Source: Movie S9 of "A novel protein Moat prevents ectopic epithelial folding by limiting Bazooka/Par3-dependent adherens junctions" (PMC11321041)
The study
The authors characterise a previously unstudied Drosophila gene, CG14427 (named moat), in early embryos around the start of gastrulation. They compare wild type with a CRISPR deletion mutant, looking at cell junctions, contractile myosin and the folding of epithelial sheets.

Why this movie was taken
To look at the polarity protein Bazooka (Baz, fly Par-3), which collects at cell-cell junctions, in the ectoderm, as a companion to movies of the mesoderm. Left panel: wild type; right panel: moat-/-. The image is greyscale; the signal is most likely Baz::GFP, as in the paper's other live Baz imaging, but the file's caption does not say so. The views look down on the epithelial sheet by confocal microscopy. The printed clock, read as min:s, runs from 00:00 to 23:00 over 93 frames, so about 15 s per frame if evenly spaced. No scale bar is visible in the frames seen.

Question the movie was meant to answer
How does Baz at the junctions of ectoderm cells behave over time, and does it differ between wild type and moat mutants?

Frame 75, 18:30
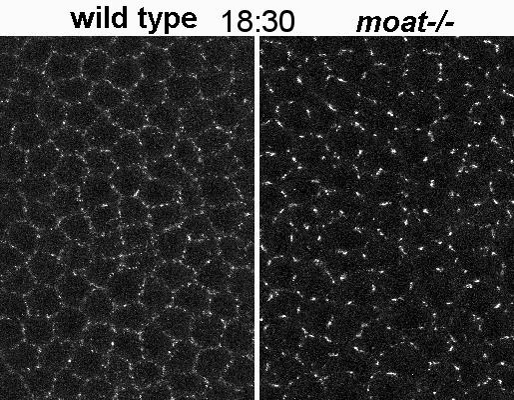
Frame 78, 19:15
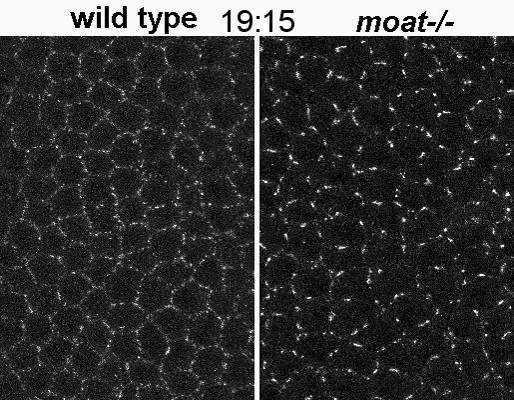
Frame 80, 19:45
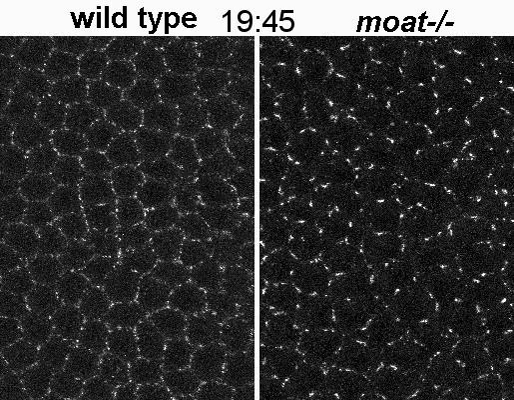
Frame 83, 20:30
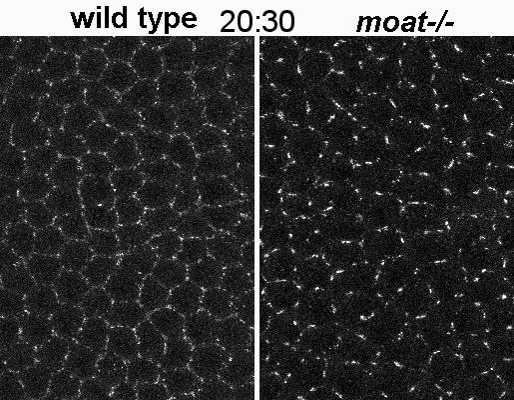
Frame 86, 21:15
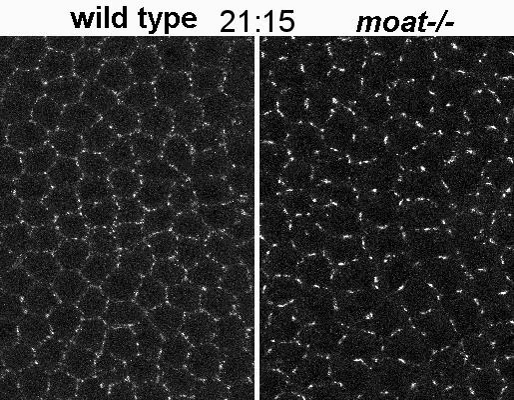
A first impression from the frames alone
Wild-type Baz becomes planar polarised without visible neighbour exchange, while the mutant bias is weak and mostly along a different direction of its sheet. From a first hint at 18:30, wild-type borders of one orientation hold about a fifth to a quarter more Baz, and this lasts to the end. Mutant cells show only a weak bias toward edges along the direction in which they widened. Baz planar polarity in germband extension is established. New here would be that coarse clustering blocks polarity, or that tissue strain orients mutant Baz instead. Body axes are unmarked, so the different orientation may reflect mounting, region or age.

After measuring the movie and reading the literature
Normal Baz becomes polarised; mutant case undecided
In the one normal fly embryo filmed, the junction protein Bazooka drains from one set of cell borders in the way already known at the start of axis extension, while the one moat mutant shows only a borderline, method-dependent bias and its tissue movements appear to run several minutes later, so this movie cannot show that moat affects the polarity.

The decisive tests, axis-marked and age-matched replicate embryos, cannot be run on these files. Everything below is one embryo per genotype.

Seen in wild type (1 of 1, about 235 borders per frame): Baz per unit border length is independent of border angle until about 14 minutes (c2 -0.006±0.016). Movie-vertical borders then become relatively richer, reaching 1.32-1.37 times horizontal ones by 21-22.5 minutes (shuffle p <0.002 in 3 of 3 late frames). It holds in 4 of 4 half-fields and, at about 58% of the size, in edges drawn from cell centroids. It comes mainly from loss on horizontal borders. Contacts change little: 173 kept, 2 lost, but 9 gained, above the baseline of 3-4 and not inspected. Mesoderm movies S7 and S8 gave 0 of 12 fits beyond 2 SE. The sheet had stretched horizontally and partly recoiled, as published for ectoderm pulled by mesoderm. If horizontal is dorsoventral, which is inferred, this is the known pattern, with Baz and myosin polarising together. The legend's 'shortly before apical constriction' sits awkwardly with that staging.

The mutant bias is borderline. None of 3 late frames is significant. Pooled late frames give c2 +0.073±0.040 and s2 -0.057±0.039, an axis near that of cell elongation, with a vertical/horizontal ratio of 0.89 at frame 91. Centroid-based edges put the axis elsewhere, obliquely, at about 3 SE. A further oblique bias at frames 61-72 is about 4 SE; motion blur explained part of its first estimate, and poor segmentation may explain the rest. So strain alignment is neither shown nor excluded. It fits poorly with peak stretch, when no horizontal bias was present, and with wild type, which polarised across its stretch.

The mutant does lack a wild-type-sized vertical bias at equal clock time. But strain-rate curves in this one pair align best with the mutant 6-7 minutes later (r 0.89 against -0.19). These curves are short and smoothed, and the fit has no significance test. At the matched time wild type was barely polarised (c2 +0.01 to -0.08), although the late mutant value is still about 2-4 SE away. The mutant also stretched faster and drifted across its stretch axis, suggesting another region. Age, region or mounting together are the likeliest account (about 60%, inferred); a real effect of moat is about 25%.

The paper uses this movie only for higher junctional Baz. The useful outcome is a caution against comparing these two panels late at equal clock time. Age-matched, axis-marked moat embryos imaged past the stretch peak would decide.

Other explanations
(a) Moat loss/coarse Baz clusters block or delay polarity: untested. For: no wild-type-like vertical bias at the same clock time; larger puncta (20.5 vs 13.3 px); late mutant c2 is not fully matched by younger wild type. Against: strain lag; n = 1 per genotype. ~25%. (b) Tissue strain orients mutant Baz: untested. For: the pooled late axis ~161 deg lies near the elongation axis and f91 ratio is 0.89. Against: two-component departure from zero is only about 2.3 SE in length (p about 0.07, estimated from a check errors), Voronoi axis at f91 is ~130 deg, no horizontal bias during peak stretch (f61-72 c2 -0.038±0.030), puncta already slightly horizontal early (c2 0.05 from f13), and the wild type stretched along the same movie axis yet polarised at right angles. ~10%. (c) Wild-type polarity is edge-length concentration or segmentation bias. Against: cells already elongated 0.10-0.11 at f49-55 with c2 ~0; Voronoi agrees; S8 flat. <5%. (d) Scan or focus artefact in wild type. Against: appears late and perpendicular to the horizontal scan. Focus cannot be checked in one plane. <5%.

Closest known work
Nearest opened: PMC11756375 (passages read): Bazooka/Par3 polarises to horizontal/transverse (AP-oriented) interfaces with the same temporal onset as myosin II and complementary to it, citing Blankenship 2006 and Simoes 2014. Same: the wild-type finding. What is left as new: only the untested mutant question. PMC11081494 (passages read): mesoderm pull stretches ectoderm along DV, then cells shrink back; no significant change in myosin polarity. Differs: myosin, not Baz; no moat. PMC11321041 (source, passages read): greater Baz clustering in moat ectoderm. PMC5583741 (opened, only the reference list matched): points to Harris and Peifer 2007 on aPKC and planar polarity, a lead only. PMC9262390 (abstract only): mesoderm forces planar polarise Pins in the head.

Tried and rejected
First segmentation without motion compensation gave a mutant amplitude of 0.13-0.20 along 114-125 deg at f61-73, while the sheet drifted up to 5.5 px/min. Compensation lowered it to 0.10-0.13 (p 0.03-0.27): blur explains part, not all. My earlier draft said 'largely motion blur'; that was too strong. A first flow script failed and was rewritten. Puncta long axes: wild type moves from +0.12 to -0.06, same direction as the edge result but confounded by cell shape; mutant constant at +0.05 to +0.08. Voronoi edges agree in wild type at reduced size and disagree with watershed on the mutant axis.

